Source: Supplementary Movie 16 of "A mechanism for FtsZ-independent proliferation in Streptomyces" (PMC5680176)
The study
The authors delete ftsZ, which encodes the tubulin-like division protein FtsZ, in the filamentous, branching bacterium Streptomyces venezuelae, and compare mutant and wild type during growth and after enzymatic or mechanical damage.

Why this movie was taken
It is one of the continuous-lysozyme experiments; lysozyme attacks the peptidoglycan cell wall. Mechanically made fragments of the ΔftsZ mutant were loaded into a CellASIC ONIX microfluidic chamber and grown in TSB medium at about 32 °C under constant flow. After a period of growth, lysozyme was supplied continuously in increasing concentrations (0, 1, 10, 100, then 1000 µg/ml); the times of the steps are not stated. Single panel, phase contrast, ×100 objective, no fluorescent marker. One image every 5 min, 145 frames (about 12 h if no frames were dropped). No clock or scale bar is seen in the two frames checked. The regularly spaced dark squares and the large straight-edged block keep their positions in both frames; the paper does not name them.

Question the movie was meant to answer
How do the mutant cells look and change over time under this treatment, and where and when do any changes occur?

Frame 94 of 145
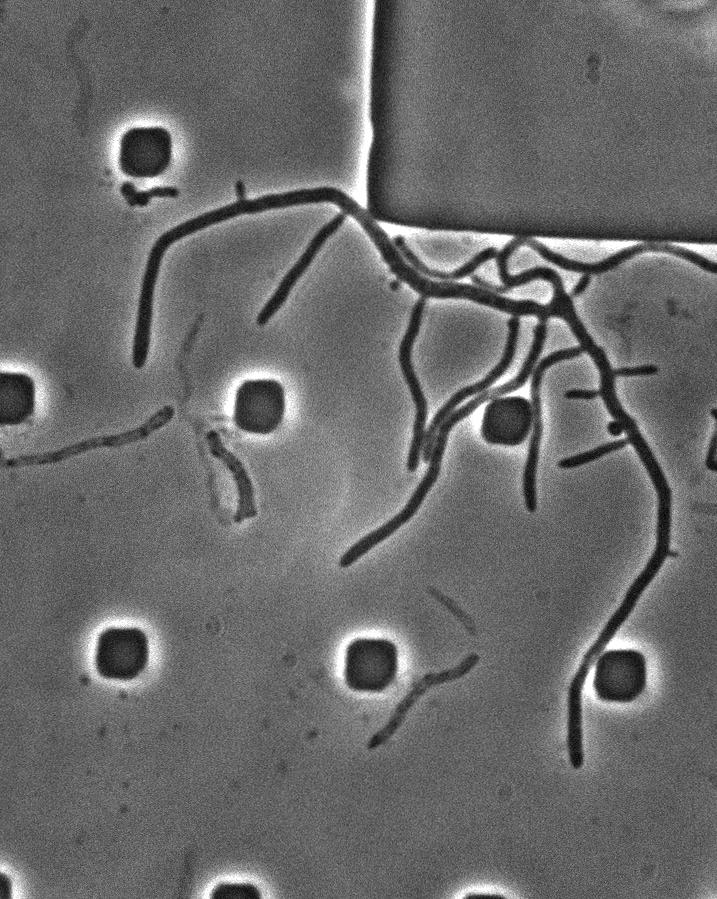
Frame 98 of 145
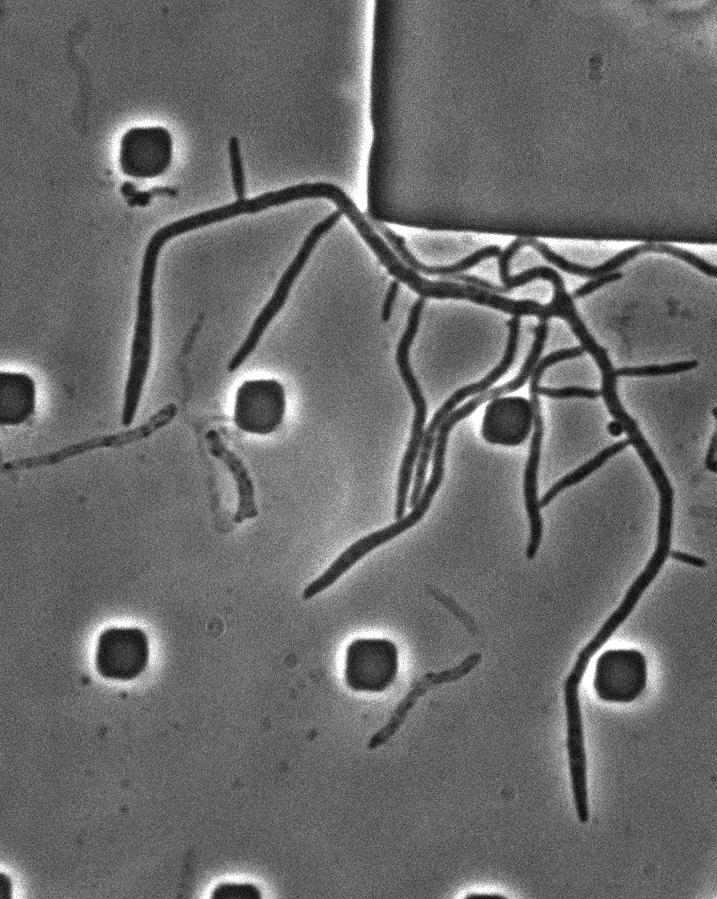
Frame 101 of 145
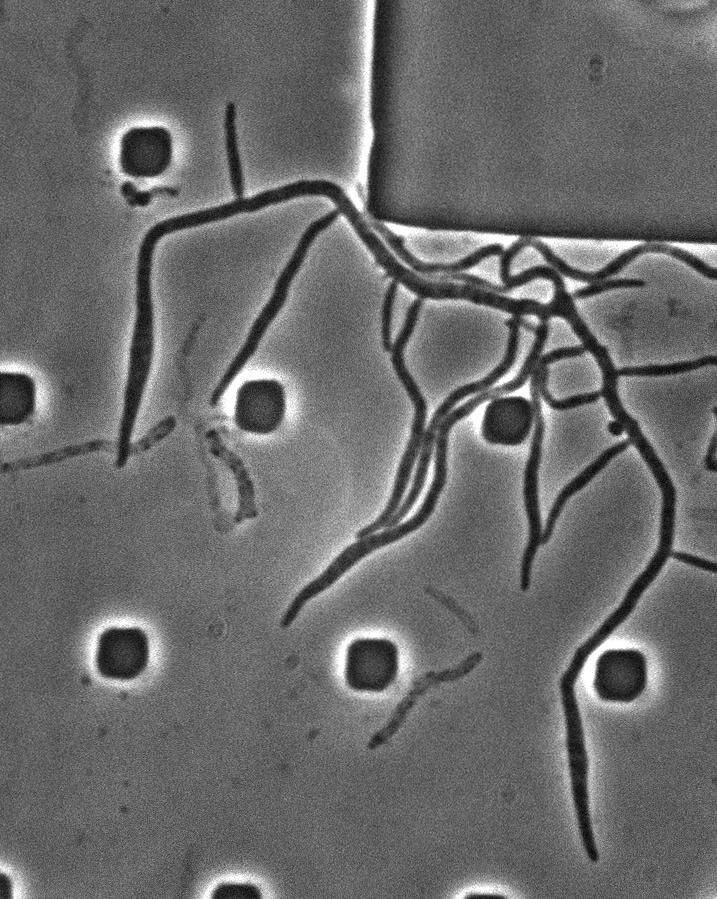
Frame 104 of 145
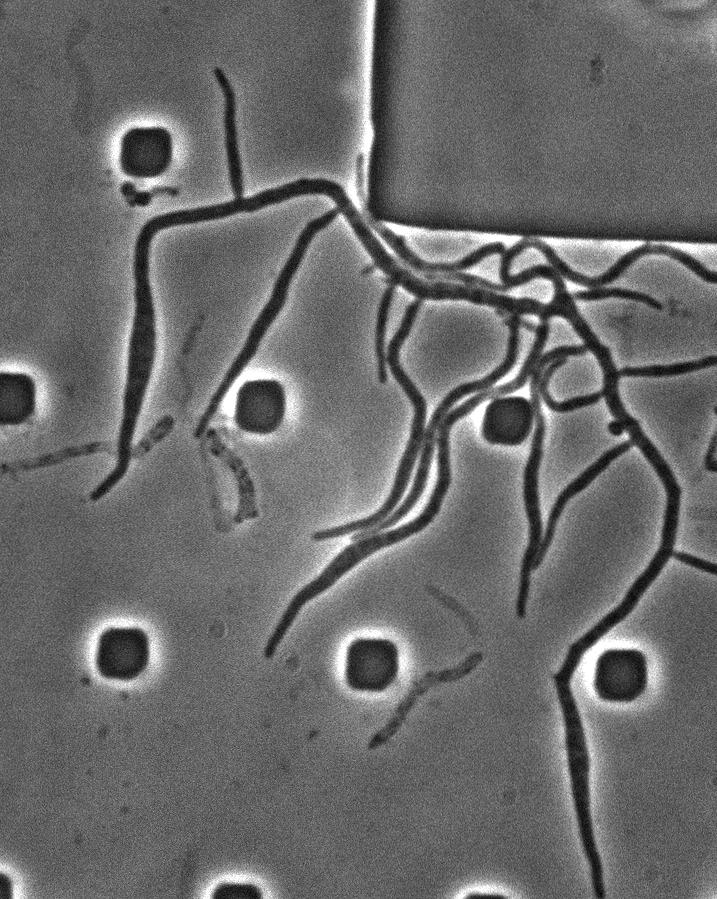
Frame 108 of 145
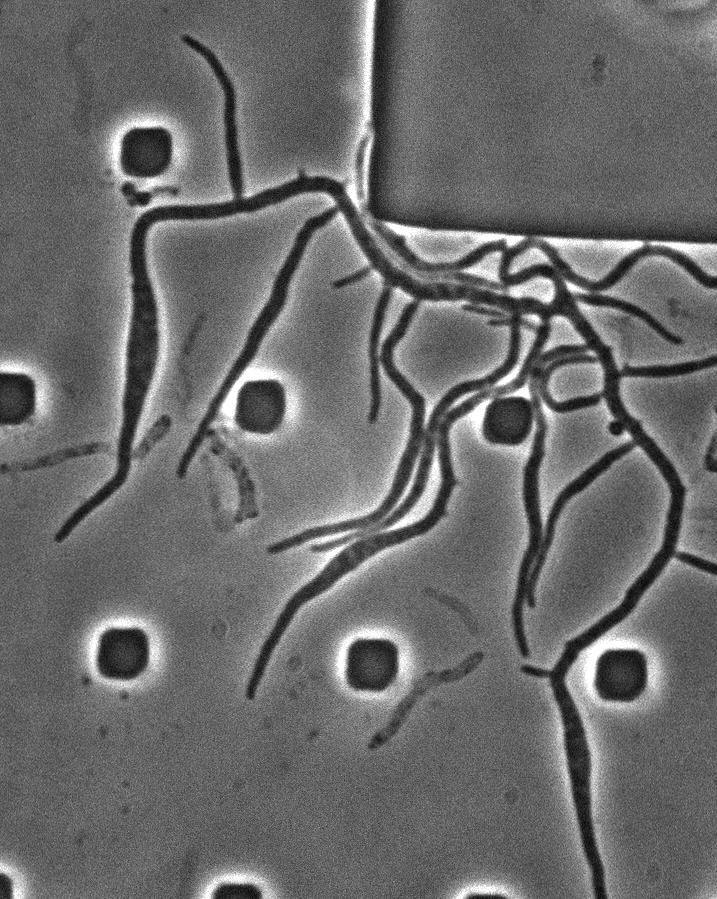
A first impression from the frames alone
Swellings map to wall that was at or just behind the tip at about frame 94. Seen: by eye on the contact sheets, the later swellings of three separate leading hyphae, and a milder thickening of the descending side branch, sit close to where each tip lay at frames 91-95. Wall built afterwards is slim, and much older wall widens less. Inference: the medium changed at about this time, plausibly with a lysozyme step, and caught nascent wall in a vulnerable state. Each swelling would then be a stationary record of wall age at the change. Poorly crosslinked new glycan, or a brief switch from polar to lateral synthesis, could both produce it. The notes describe swelling behind the tips but do not test this birth date or include the side branch.

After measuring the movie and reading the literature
Bulges mark where hyphal tips once stood
In one mycelium of a branching bacterium under an enzyme treatment that cuts cell walls, six of six measurable filaments became widest at the stretch of wall their growing tip was building during the same 10 to 20 minutes, strongly in three and mildly in three, but what triggered this is untested.

What could not be tested comes first: the times of the lysozyme steps are unpublished, no movie switches medium without lysozyme, and no wall label was used. The cause is therefore inference. The geometry is not.

Streptomyces hyphae lengthen at their tips, so position along a hypha records when that wall was made. The first reader proposed that the swellings in this movie all sit on wall made at about frame 94. In this mycelium, 6 of 6 hyphae that could be measured agree: three swell strongly, three mildly. At frame 104 the widest wall dates to frames 93.8, 94.0, 94.3 and 93.5 in the left, down, fourth and side hyphae, with a pooled SD of 0.5-0.6 frame at any threshold; two hyphae outside the claim date to about 92-94. A seventh shows only a plateau, and two bundled ones could not be traced. The mark is not a fixed distance behind the tip: tips move on 130-150 px while the dates hardly change. Later dates drift by one to three frames as the wall stretches or traces fail. Wall born after about 98 is slim, and old arms gain only about 2 px.

The swelling starts at the tip. In the four hyphae followed frame by frame, apical width rises at 91, peaks at 92-94 and is normal by about 98, with no clear slowing. That cohort then yields for over two hours.

Elsewhere the record is mixed. In ΔftsZ Movie 17 one hypha does the same at frames 41-42 until lysis. In wild-type Movie 14, 2 of 3 hyphae swell most on wall born at about 46-48, but one of these ends at a presumed cross-wall, and the third, in the same field, does not swell. Wild-type Movie 15, ΔftsZ Movie 18 and pulsed Movie 21 show none by eye.

A lysozyme step is the likeliest trigger (0.6), but a flow or osmotic shock, or an internal event in one shared cytoplasm, remains open. Slim growth after 98 argues against simple vulnerability of all nascent wall; weak crosslinking and altered apical synthesis cannot be separated.

The paper shows the swollen hyphae in Fig. 2h,i but discusses only lysis and cross-walls; Fig. 3 and Supplementary Fig. 5 show none marked. The nearest paper opened, PMC13432765, reports tip swelling after DivIVA overproduction, without timing. What is left as new is the shared, lasting date-mark in the wall, in one mycelium.

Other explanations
(1) Swelling at a fixed distance behind every tip: against, birth estimates stay put while tips advance 130-150 px; 3%.
(2) Radial ageing (older is wider): against, old arms gain about 2 px; 2%.
(3) Non-lysozyme shock at a medium, osmotic or pressure change: untested for lack of a control; for, no dose-time link is available and growth at normal calibre resumes within about 25 min; against, the Movie 17 swelling runs into lysis; 20%.
(4) Internal event (turgor or supply) in one shared cytoplasm: would synchronise all six hyphae, which belong to one undivided ΔftsZ mycelium; the unswollen third wild-type hypha weakens the argument for an outside signal; against, two wild-type hyphae share a birth window; 15%.
(5) Contact or bending at pillars: against, the left swelling lies in open field; 2%.
(6) Display, focus, drift or tracing artefact: against; 2%.
(7) In wild type, a compartment bounded by septa rather than wall age: partly true for the upper Movie 14 hypha, whose swollen part ends abruptly at the presumed division site, so its age-dating is weak.

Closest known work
Nearest opened: PMC13432765 (opened, passages): Streptomyces albus DivIVA overproduction gives hyphal tip swelling and bulging, and cslA mutants are lysozyme-hypersensitive. Same: a vulnerable growth zone. Different: genetic, no timed step, no birth-dating. PMC5680176 (opened, source): same movies, lysis only. Abstracts or openings only, not opened: PMC9882835 (Aspergillus, tip growth and bulging as wall secretion against deformation), PMC13321839 (Aspergillus tip lysis by glucan-synthase inhibitors), PMC6191288 (mycobacterial peptidoglycan at poles and sidewall). Plastic apical wall in tip growers is general knowledge. Left as new: a swelling shared by several hyphae, fixed in the wall and dated to one 10-20 min window of tip synthesis. Six searches found no report; these match titles and abstracts only.

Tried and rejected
Independent mark of the switch (background, focus, pillar jumps): none at 91-94. A guess of steps every 30 frames (34, 64, 94, 124) has no support at 34 or 64 and is not used. First trace of the fifth hypha at f100/f104 took a wrong route and was redone. Left and side f121 profiles rejected. Fourth-hypha profiles after f108 noisy. Bundle hypha A untraceable. The third wild-type trace leaves the hypha for a stretch (zeros), but its distal part, covering the f45-48 tip positions, is valid and shows no bulge: 10.4 to 10.7 px at most near f45 wall by f80. No micrometre calibration.

